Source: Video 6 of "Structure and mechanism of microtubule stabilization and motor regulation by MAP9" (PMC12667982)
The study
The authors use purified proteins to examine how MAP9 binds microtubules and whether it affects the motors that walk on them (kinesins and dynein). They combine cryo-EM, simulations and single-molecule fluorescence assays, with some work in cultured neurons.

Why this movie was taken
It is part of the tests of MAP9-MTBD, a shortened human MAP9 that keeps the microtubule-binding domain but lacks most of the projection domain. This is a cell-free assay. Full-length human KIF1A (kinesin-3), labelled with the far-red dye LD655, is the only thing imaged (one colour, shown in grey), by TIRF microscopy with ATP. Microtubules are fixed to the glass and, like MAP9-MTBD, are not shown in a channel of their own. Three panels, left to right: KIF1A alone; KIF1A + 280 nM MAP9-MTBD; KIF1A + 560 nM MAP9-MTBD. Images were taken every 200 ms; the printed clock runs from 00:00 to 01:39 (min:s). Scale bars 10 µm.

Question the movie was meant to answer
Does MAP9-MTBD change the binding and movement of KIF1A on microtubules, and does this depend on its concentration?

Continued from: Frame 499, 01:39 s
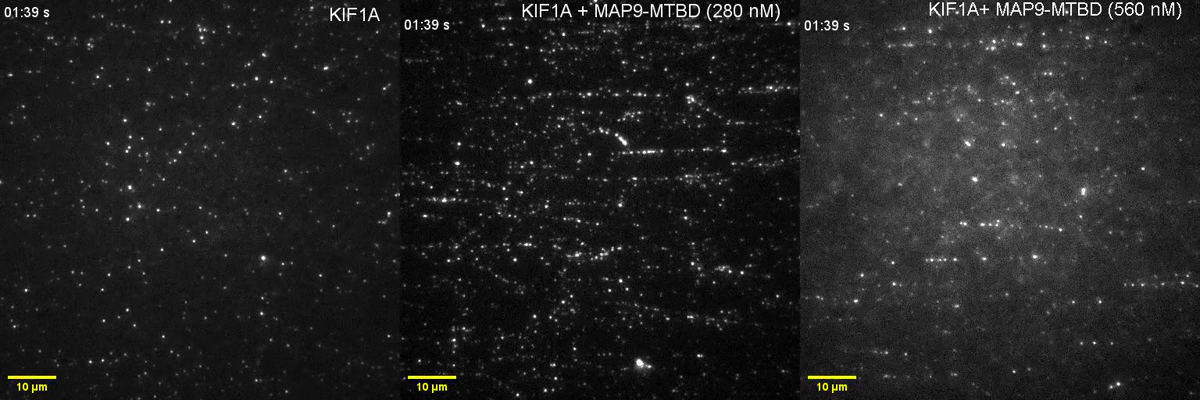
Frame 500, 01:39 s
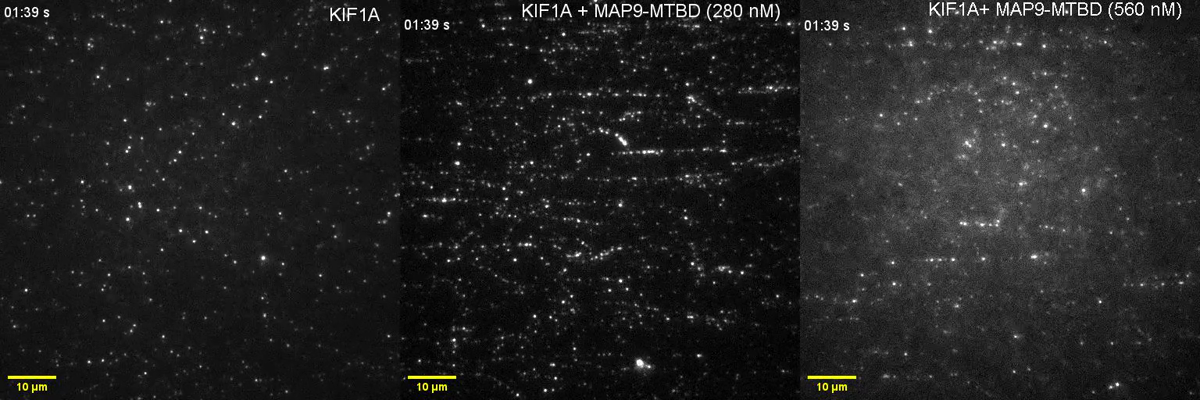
KIF1A stays largely in place on its tracks over this last step, which is one 200 ms image. With 560 nM MAP9-MTBD, the motors in the compact group on a lower microtubule keep almost identical spacing. Two of them have already held their places for several seconds, so they are paused, whereas the outermost one, recently moving, lies about 0.4 µm onward; walking at 1 µm/s would give only about 0.2 µm, close to the resolution. On the neighbouring track, three spots hold still while the end one lies nearly 1 µm onward. That would need about 4 µm/s, too fast for a KIF1A walking here, so one motor probably left and another landed nearby.

Motors off the dense files turn over faster. One bright cluster all but vanishes, more like abrupt detachment than gradual bleaching, and a doublet reduces to one spot. A blurred patch gives way to a compact spot, perhaps an aggregate settling onto the surface from solution.

KIF1A alone and the 280 nM condition are essentially unchanged, so the earlier conclusion and its caveat about unequal microtubule length stand.

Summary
KIF1A is a kinesin-3 that uses ATP to step along microtubules; in other work its K-loop contacts the tubulin tails (PMC11219953). Here only the motors show where the glass-fixed microtubules and any MAP9-MTBD lie. KIF1A walks in all three conditions from the first seconds to the last, mostly in one direction on each track. Alone, it makes runs of 9-16 µm at 0.7-1.1 µm/s (for example 18-29, 57-72 and 77-95 s). With 280 nM MAP9-MTBD, dense traffic includes runs of 20-30 µm at 1-1.4 µm/s (22-54 and 32-47 s), and one arched microtubule seems to break or come loose at 9.6-13 s. At 560 nM, fewer tracks are marked under more haze; bright groups land and walk at about 1 µm/s, often slowing and stopping (1-13, 26-33, 41-48 and 63-80 s), while others hold position for 10 s or more. All conditions lose spots, consistent with bleaching or motor loss: about 60% alone and about 30% with either MAP dose.

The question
The movie answers partly. MAP9-MTBD does not block KIF1A, and walking does not need it. Speed shows no clear change: runs longer than 3 µm have medians of 0.73, 0.80 and 0.77 µm/s at 0, 280 and 560 nM. Binding per track length also starts alike (about 3 resolvable spots per 10 µm in each), so the crowding at 280 nM reflects mainly that motors mark about 1.8 times more microtubule there than in the field without MAP, and recruitment is not established; crowded spots are undercounted. The clearest dose-related difference is mobility: among track-bound motors seen for at least 2 s, about 30%, 33% and 16% walk. Added noise matching the haze did not reproduce that drop in the KIF1A-alone field. Still, there is one field per condition, MAP coverage and full microtubule length are unseen, and the KIF1A-alone panel is the same recording used in the full-length MAP9 movie, so it may not be a paired control.

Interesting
1. Fewer track-bound KIF1A motors walk at 560 nM, yet those that do keep normal speed. Dense MTBD might stall motors at patches, or more inactive or clustered motor might be present. In other work, the MTBD of MAP7 overlaps kinesin-1's site and inhibits it (PMC8985661), and some septin coats increase KIF1A pausing (PMC10463263). Low to moderate confidence. Test: titrate labelled MAP on imaged microtubules, several fields per dose, and score walking share, pauses and run length.

2. Compact KIF1A groups at 560 nM walk and loosen into strings (22-26 and 74-80 s), then stop, some within the same stretch of track. Motors may land as oligomers or small aggregates and separate as they walk. Bright aggregates also land without MAP. High confidence in the walking, low in the cause of grouping. Test: count bleaching steps, mix two dye-labelled motor pools, and pre-clear aggregates by centrifugation.

3. Long-held KIF1A sites occur in all three conditions; at 560 nM one lasts from about 25 s to beyond 50 s before largely clearing. Lattice defects, crossings, MAP patches or inactive motors could cause this. High confidence in arrest, low in cause, and the pauses without MAP show that MAP patches cannot be the only one. Test: map pauses against labelled MAP and tubulin.

